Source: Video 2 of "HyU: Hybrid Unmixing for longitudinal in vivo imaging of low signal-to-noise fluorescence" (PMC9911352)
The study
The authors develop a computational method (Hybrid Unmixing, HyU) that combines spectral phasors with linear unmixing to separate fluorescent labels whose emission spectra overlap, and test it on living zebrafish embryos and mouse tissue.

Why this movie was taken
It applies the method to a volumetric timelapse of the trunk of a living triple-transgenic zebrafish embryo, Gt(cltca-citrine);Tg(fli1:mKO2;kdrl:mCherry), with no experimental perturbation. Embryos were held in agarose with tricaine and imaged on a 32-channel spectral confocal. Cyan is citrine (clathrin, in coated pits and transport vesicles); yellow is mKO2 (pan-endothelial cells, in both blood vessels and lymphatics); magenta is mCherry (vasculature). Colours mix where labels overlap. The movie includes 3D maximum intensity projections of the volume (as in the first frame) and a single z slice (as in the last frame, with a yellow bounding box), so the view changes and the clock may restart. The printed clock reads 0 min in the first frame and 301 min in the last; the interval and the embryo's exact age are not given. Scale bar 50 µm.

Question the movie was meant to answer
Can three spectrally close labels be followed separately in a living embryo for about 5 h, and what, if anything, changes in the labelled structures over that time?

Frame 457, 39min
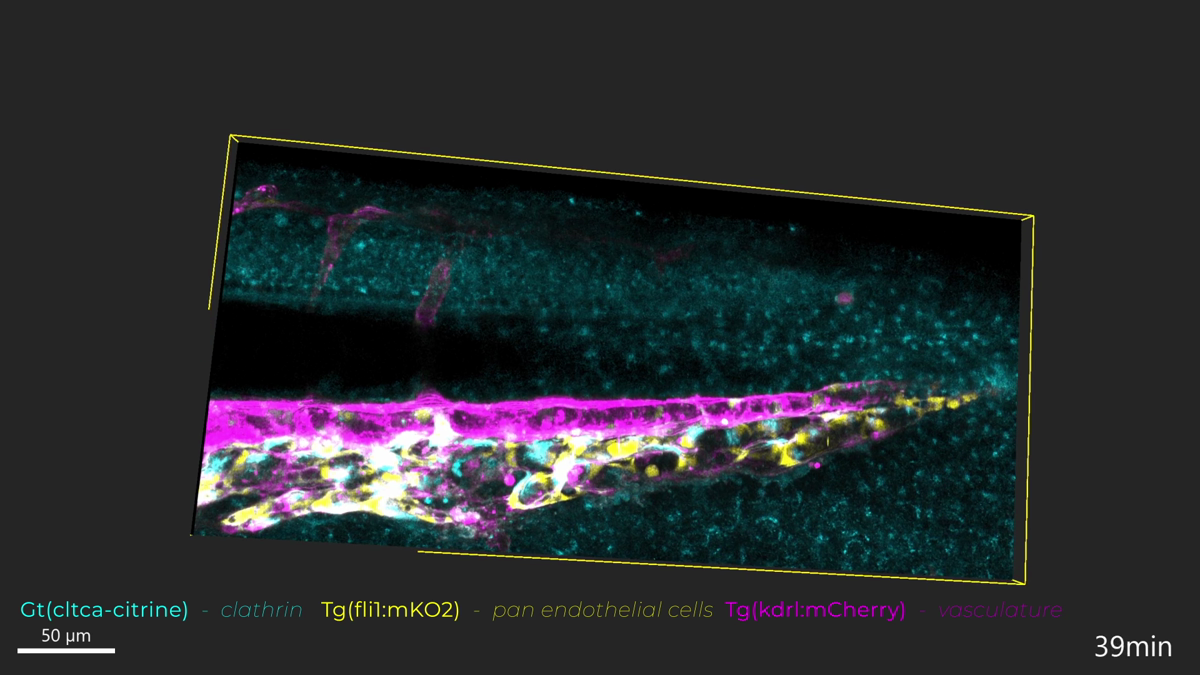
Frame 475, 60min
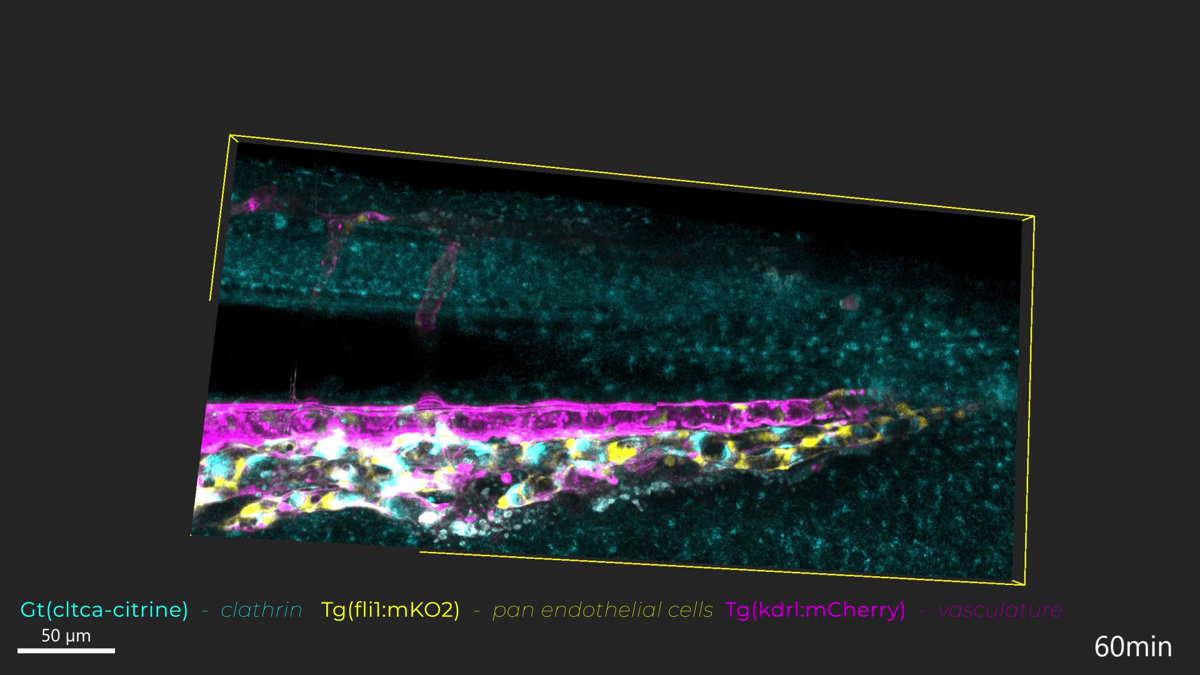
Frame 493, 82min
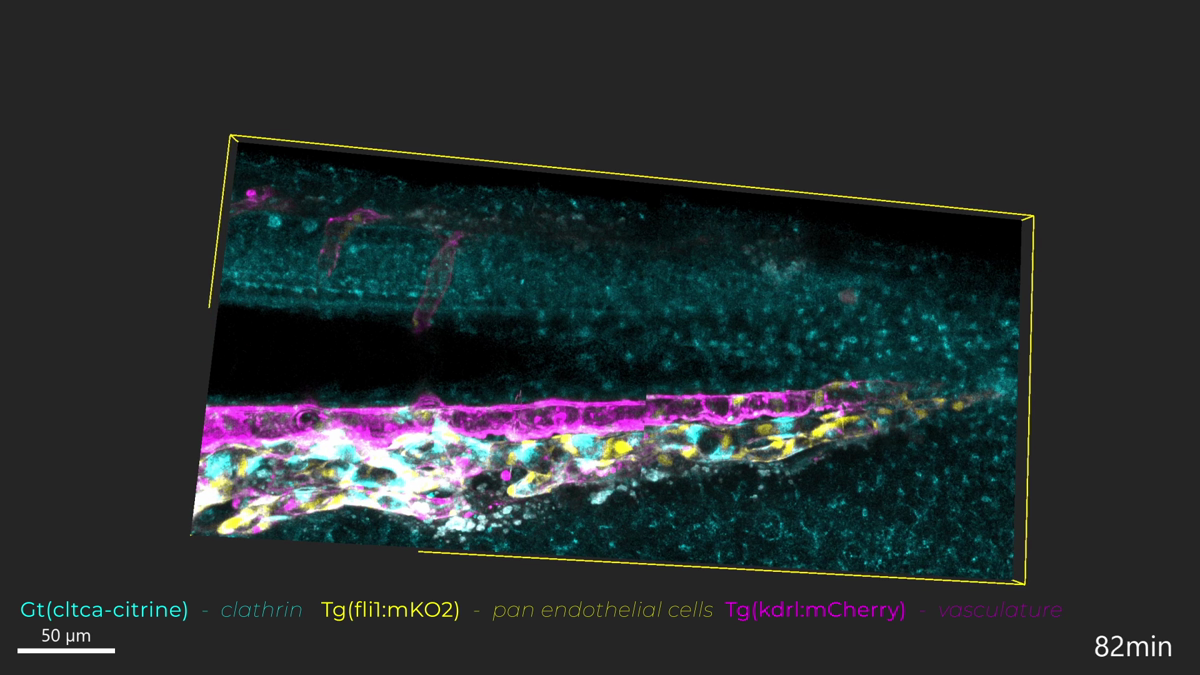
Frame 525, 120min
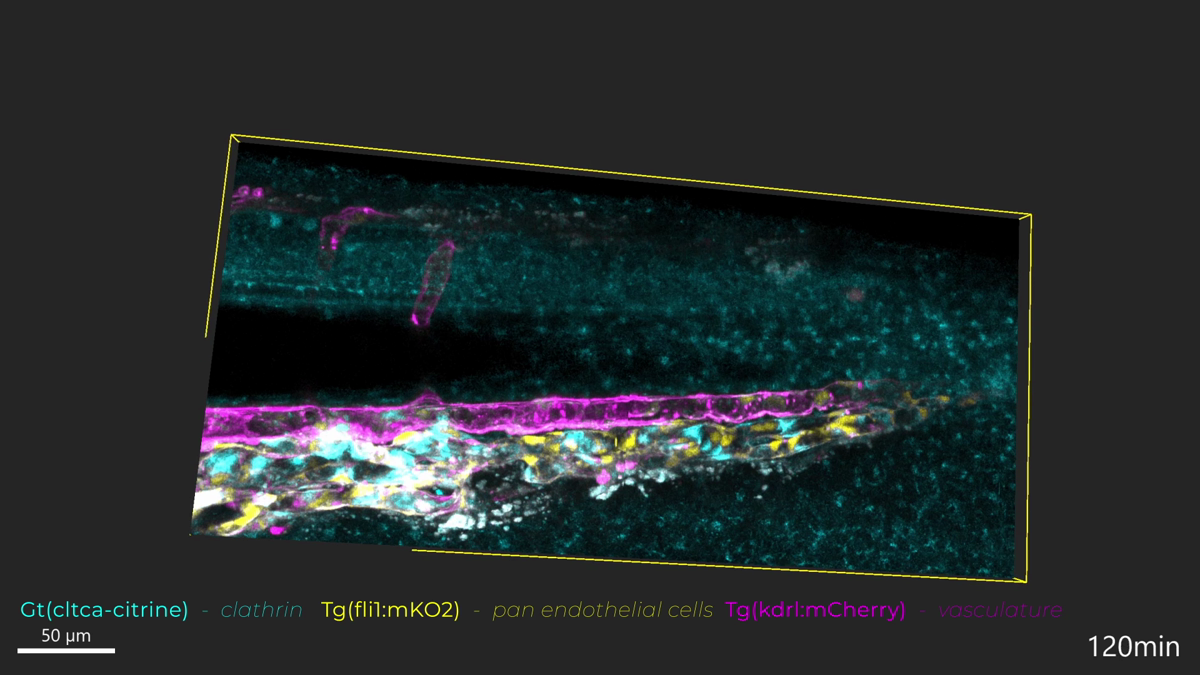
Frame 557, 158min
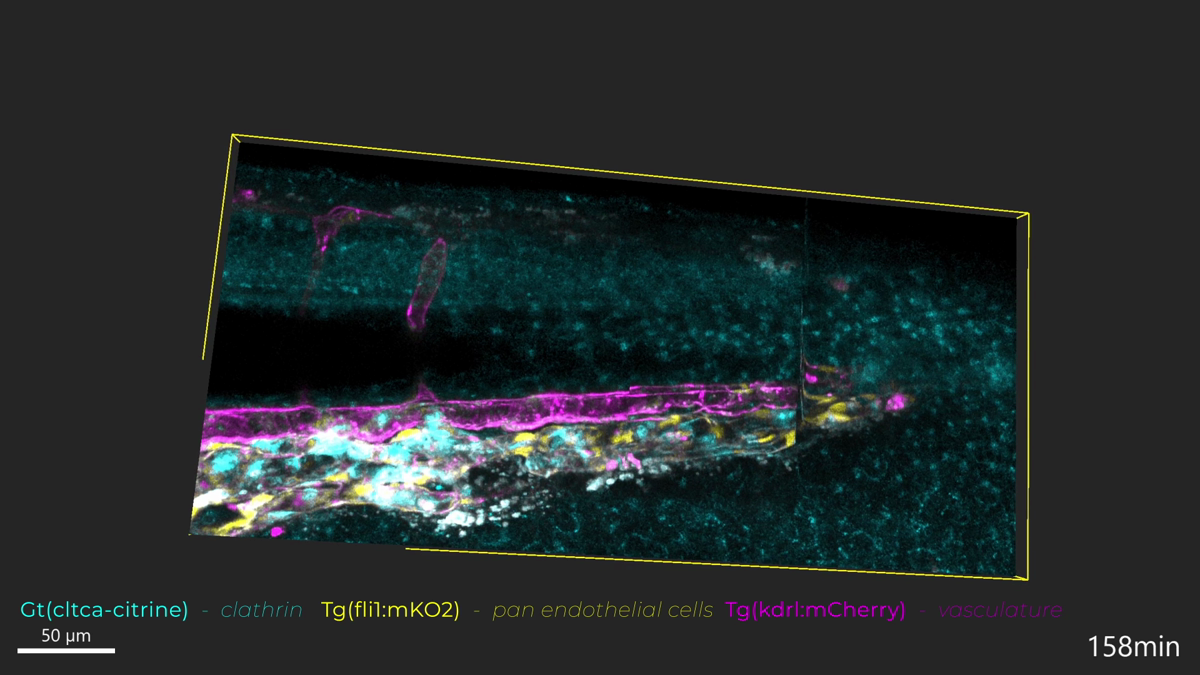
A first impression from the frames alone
The plexus resolves into separate citrine-rich and mKO2-rich patches. Seen: cell-sized citrine-rich bodies alternate with mKO2-rich bodies inside the plexus, and citrine-dominated area around the venous root becomes more extensive between about 96 and 202 min. The root then stays citrine-rich. If real, plexus cells differ in clathrin abundance rather than forming one uniform venous population. Caudal venous endothelium is known to include highly endocytic scavenger cells, so high clathrin could mark them, but blood-niche cells could also do so. The apparent increase may instead be citrine unmasked as mKO2 and mCherry fall. Near-exclusive labels could also arise from mosaic fli1 expression or from unmixing assigning each pixel mainly to one dye.

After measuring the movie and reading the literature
Patchy clathrin in tail veins; spread mostly dimming
In one zebrafish the tail-vein network shows uneven patches of labelled clathrin, but about two thirds of their apparent spread occurs while clathrin signal is not rising and the two other dyes are getting dimmer.

What is missing comes first: there are no raw spectra, no scavenger, macrophage or blood-progenitor marker, and no curated cell count. Identity of the clathrin-rich bodies is therefore untested, and the time series is one fish.

The mosaic itself is there. Between 16 and 28 citrine-dominant patches appear in each of 13 time points from 0 to 240 min. The pattern carries over from one time point to the next (r = 0.66; 0.08 for shifted controls) and is still above control at three steps (0.34), but nearly lost at eight (0.15). One body followed of one stays put from about 60 to 218 min at 12-15 um; most thresholded patches are smaller than a cell.

The labels are not exclusive. The slice is drawn so that only the strongest dye sets the hue. Read that way, citrine patches hold about 1.6 to 2 times as much displayed citrine as the next dye. In Video 3, a second fish with the two labels in separate panels, the plexus also has patchy citrine, but it correlates positively with mKO2 (0.44-0.59; mKO2 partly saturated). Supplementary Fig. 25, a two-label fish, shows patchy citrine inside near-continuous mKO2. Within our own slice the correlation dips to -0.26, which runs the other way but is distorted by the display.

The spread of citrine-dominant area has two phases. From 0 to 82 min it grows from 0.12 to 0.23 while citrine rises and the other dyes stay flat; a real rise, cell movement or focus cannot be told apart because the root is saturated. From 82 to 202 min it grows from 0.23 to 0.47 while citrine falls and the others fall faster; dimming only the others by the observed relative factor of 0.8 predicts 0.42. This phase, about two thirds of the growth, is best read as unmasking. One event supports it: between 319 and 330 min, in the projection, mKO2 and mCherry rebound at the root with citrine unchanged, and citrine dominance falls from 0.49 to 0.00 there and from 0.45 to 0.03 in one vessel. That root box had shown little citrine dominance before 311 min, and the plexus box none to lose, so the reversal is not a direct replay of the slice. The cause of the dimming is unknown.

The nearest biology is a subset of caudal venous cells that captures particles through Stab2 (PMC9665412). What is left as new is only that citrine patches persist for one to two hours. The next test is per-cell citrine with a stab2 or mrc1a reporter, a macrophage label, a tracer and raw spectra.

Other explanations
Scavenger endothelium with high clathrin: for, a subset of caudal venous cells takes up particles through Stab2 and stabilins use clathrin-dependent uptake; against, no marker or tracer here. About 25%.
Nucleus versus cytoplasm contrast: for, typical patches are only 5-8 um and cyan often abuts yellow; against, one body of 12-15 um. Not tested. About 30%.
Macrophages or blood progenitors: for, rounded lodged bodies and a stellate citrine-bright cell outside the plexus; not tested. About 25%.
Mosaic fli1:mKO2: against, citrine itself is uneven. About 15%.
Unmixing forcing one dye per pixel: against, mixed pixels and positive correlation in Video 3; not testable without spectra. About 10%; the maximum display certainly exaggerates contrast.
True citrine increase at the root: 0-82 min open (level rises, but saturation, cell movement or focus could do it); after 82 min contradicted by the falling level, about 5%.
These overlap, so the figures do not sum to one.

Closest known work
PMC9911352 (source, opened): prints patchy citrine in the plexus (Supplementary Fig. 25, Fig. 6) without a biological claim.
PMC9665412 (opened), nearest biologically: fibrillar nanoparticles accumulate in 'a subset of venous endothelial cells' of the caudal vein and need Stab2. Same tissue and same idea of unequal endocytic cells; no clathrin reporter.
PMC13370947 (opened): Stab1/2 in caudal hematopoietic endothelium, less dextran uptake on loss, clathrin-dependent uptake cited for stabilins; no clathrin imaging in the passages read.
Left as new: only a time series suggesting that citrine patches persist for one to two hours. A check found no dedicated paper on the trap line; the original report cited by the source was not opened.

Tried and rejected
Additive colour separation of the slice: rejected because the two brightest channels are equal; redone with a maximum model. Results that went against or did not help: slice citrine-mKO2 pixel correlation runs from -0.26 to +0.39 with time, negative in the middle of the movie, as exclusion would give, but distorted by the display; map persistence falls to 0.15 by eight steps; root citrine rises over 0-82 min; the projected root does not follow the slice, and the projected plexus shows no cyan dominance; the 0.99 correlation of cyan area with the citrine/other ratio is built in by definition and proves nothing. Video 3 correlation (0.44-0.59) has coarse pixels and 27-36% mKO2 saturation.

